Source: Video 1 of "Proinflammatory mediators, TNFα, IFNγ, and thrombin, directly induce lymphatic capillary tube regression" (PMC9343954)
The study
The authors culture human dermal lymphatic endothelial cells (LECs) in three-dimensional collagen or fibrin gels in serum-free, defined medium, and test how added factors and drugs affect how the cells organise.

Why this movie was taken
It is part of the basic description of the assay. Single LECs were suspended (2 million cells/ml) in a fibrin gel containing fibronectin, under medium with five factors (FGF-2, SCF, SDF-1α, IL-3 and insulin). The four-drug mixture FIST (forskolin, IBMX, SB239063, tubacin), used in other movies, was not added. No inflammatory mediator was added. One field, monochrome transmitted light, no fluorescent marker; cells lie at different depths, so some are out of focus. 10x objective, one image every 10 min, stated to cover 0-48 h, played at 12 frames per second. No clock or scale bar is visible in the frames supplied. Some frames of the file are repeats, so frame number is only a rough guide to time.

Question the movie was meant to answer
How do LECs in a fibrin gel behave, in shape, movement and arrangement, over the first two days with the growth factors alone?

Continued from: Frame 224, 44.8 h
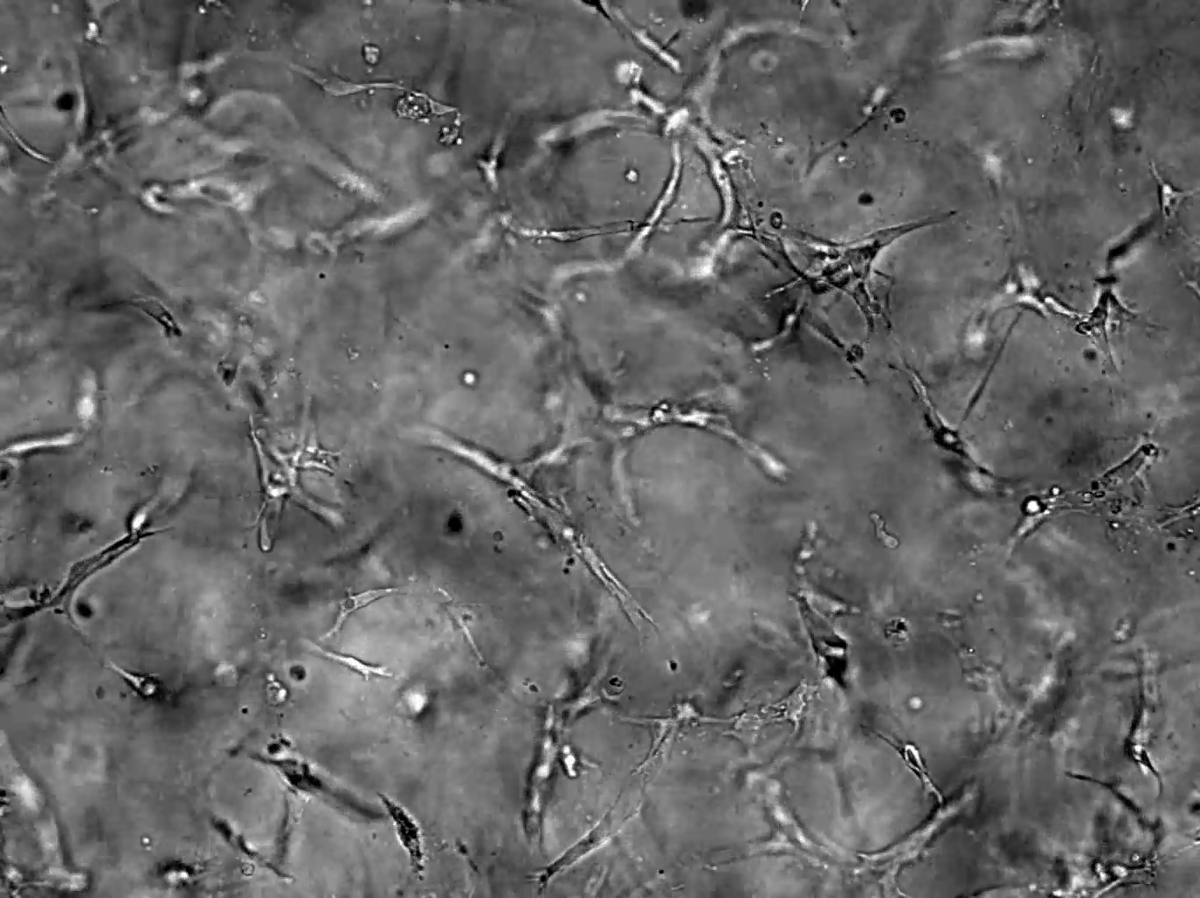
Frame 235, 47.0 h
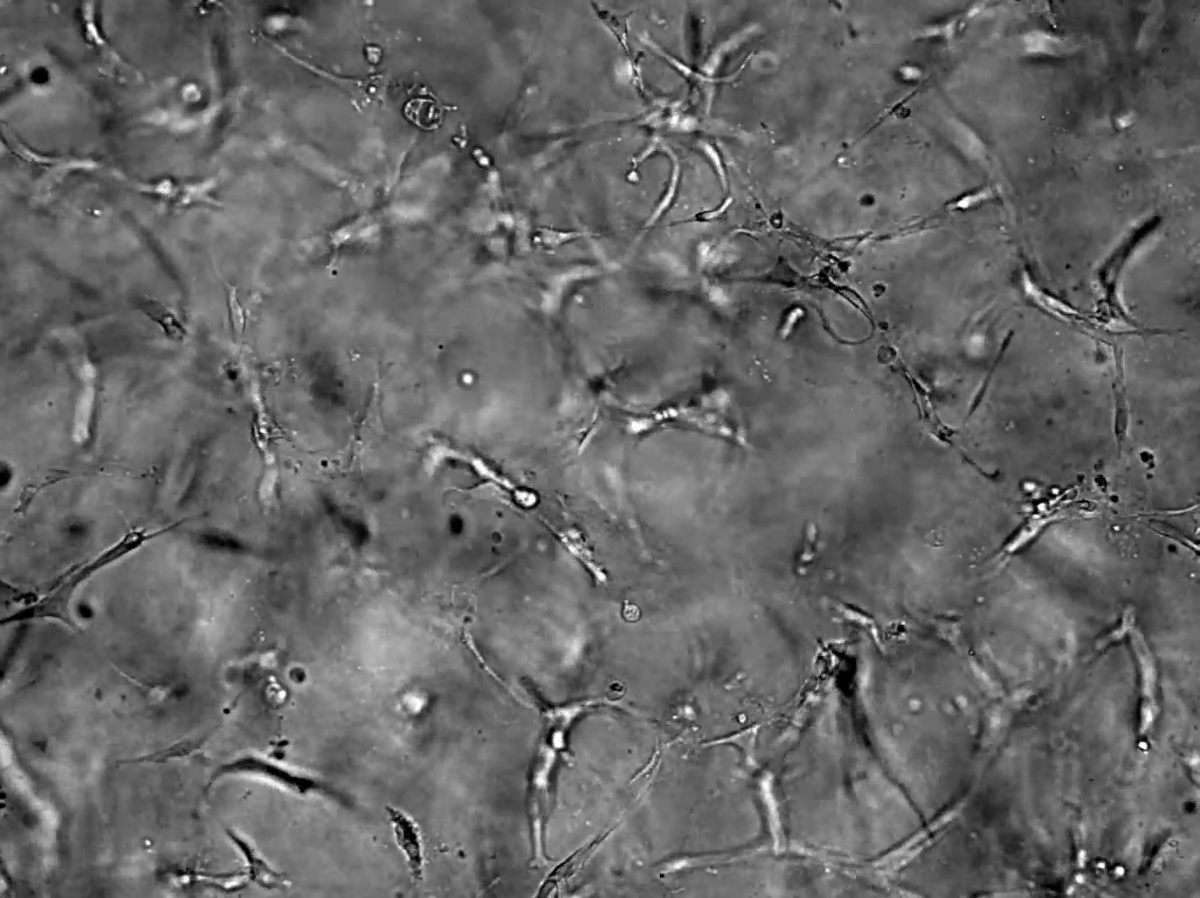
The LECs reach two days still exchanging links, without settling into a stable network. The central forked cord loses its branch to the arched cells by about 46.2 h, gains a rounded, bright body by 46.4 h and is split by 47.0 h. Detachment may have released tension and let cells round up; blebbing or death could look similar. Below it, the fine strand that had thinned is again continuous with the Y-shaped assembly by 45.4 h.

Below the old left hub, the many-branched cell withdraws its lower arms by 45.6 h and probes toward the forked cord, reaching its tip at about 45.4 h. This process separates by 46.0 h, leaving a fragment, and the cell then elongates along a vertical line with a spindle cell above. Such re-extension shows that it remains motile.

The top assembly's leftward arm reaches its neighbour around 45.6-46.2 h, then thins away as other arms shorten. On the right, a new descending strand reaches the lower cluster but has drawn back by 47.0 h.

Lower right, cells instead rebuild a curved cord into a branched mesh, sending two arms onto it by 47.0 h. With the factors but no drug mixture, cells here remain motile and keep assembling cords, yet connections do not last; lumens remain unproven.

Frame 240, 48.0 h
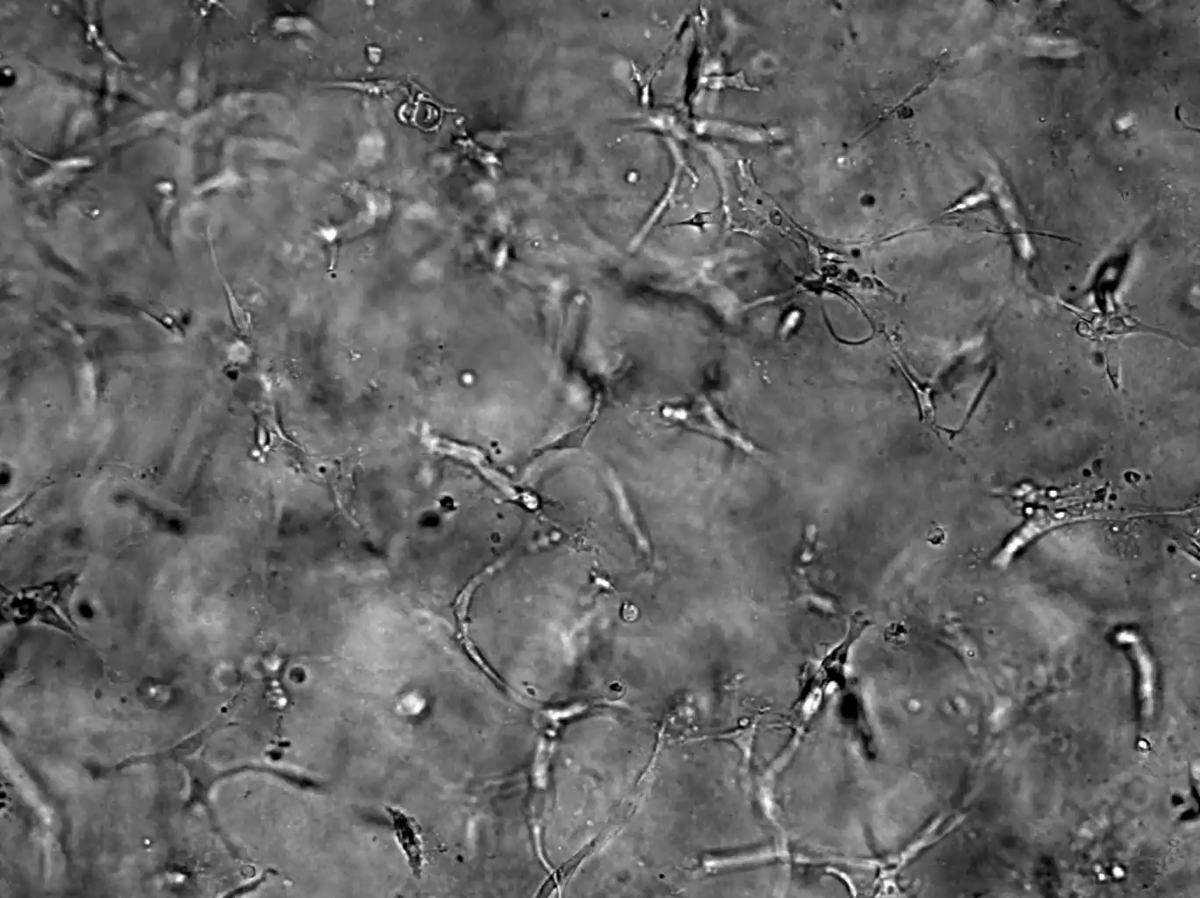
The LECs end the second day by rewiring the centre: old arms withdraw while neighbours supply new ones. The arched group's side sends a fan-shaped process toward the forked cord from 47.2 h, which reaches the rounded body by 48.0 h, apparently restoring the branch lost around 46.2 h. From below, the Y-shaped assembly's upper arm gains a thin extension at 47.2 h that becomes a long curved cord ending near the same site. Meanwhile the forked cord's lower arm thins and breaks into small remnants. Probably cells converge on tracks or fibres already remodelled by their neighbours.

Below the old hub, a process contacts a separate spindle cell by 47.6 h, and the two then form one diagonal strand. In the lower-right mesh, one arm withdraws by 47.2 h while another branch joins the upper cells by 47.6 h.

Without the drug mixture, LECs in factor-treated fibrin therefore keep extending and assembling cords to 48 h, but connections remain provisional; lumens and junctions are unproven.

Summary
Dispersed LECs probe the fibrin, elongate along protrusions and join into branching cords that they keep dismantling. Mostly round at 0 h, they send out thin, retractable processes from about 1.2 h. By 6.2 h many are spindle-shaped or branched and some reach neighbours; by 9.8 h several cells meet at shared nodes, and by 12.5-16.3 h multicellular cords are common. From then to 48 h, turnover dominates: a central mesh closes at 19.7 h and opens by 20.5 h, the right-hand cord parts and rejoins repeatedly from 20.7 to 32.5 h, and the left hub is repeatedly rebuilt. Long cords at 40.2 h fragment over the next few hours, while new links still form at 48 h. Probably integrin adhesion and actomyosin tension extend cords, membrane-MMP proteolysis makes room for bodies, and links fail when pull exceeds adhesion. Some death may contribute to the granular remnants. None of these molecules is visible here.

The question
In fibrin with the five factors, LECs change from round to elongated and branched, move, and assemble multicellular cords, but do not settle into one stable network by 48 h. The movie answers clearly for shape and arrangement: compare 0, 16.3, 29.7, 40.2 and 48.0 h. It answers partly for movement, because crowding and depth prevent reliable tracking and some losses may be cells leaving focus. The file holds only about 150 different images, roughly one per 20 min if it spans 48 h, so shorter contacts are missed. It does not establish lumens, junctions or death. Without a factor-free control, fibrin and fibronectin could account for some of the behaviour; in related work these five factors are required for human endothelial tubes in fibrin (PMC9441561). The companion fibrin movie with FIST changes less between successive images late on (correlation about 0.71, against 0.61 here), which fits steadier cords with the drugs, though depth and density could differ. One field cannot show how typical it is.

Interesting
Cords re-form along former routes, most clearly on the right between 20.7 and 32.5 h. Cells may reuse proteolysed tracks, as reported for tunnels cleared by MT1-MMP (PMC9441561), or aligned fibres. Moderately sure of the reuse, unsure of the cause; image labelled fibrin and block MMPs before or after the first cord forms.

Some compact bodies left after cord loss re-extend, as below the left hub at 38.4 h. Rounding may therefore often be retraction, not death. Moderately sure, since identity was not tracked; combine sparse membrane labelling with a death dye, and test whether lowering myosin activity prolongs links.

One cell low in the centre stays round in almost the same place from 0 h, does not spread when a neighbour's process touches it from 16.9 h, and collapses between 21.3 and 21.7 h into a small dense remnant that remains there to 48 h. Failure to spread may have led to death, or death may have begun earlier. Its fixed position suggests little lasting local gel displacement. Sure of the collapse and the position, unsure of the cause; use a viability dye, integrin staining and embedded beads to measure matrix movement.

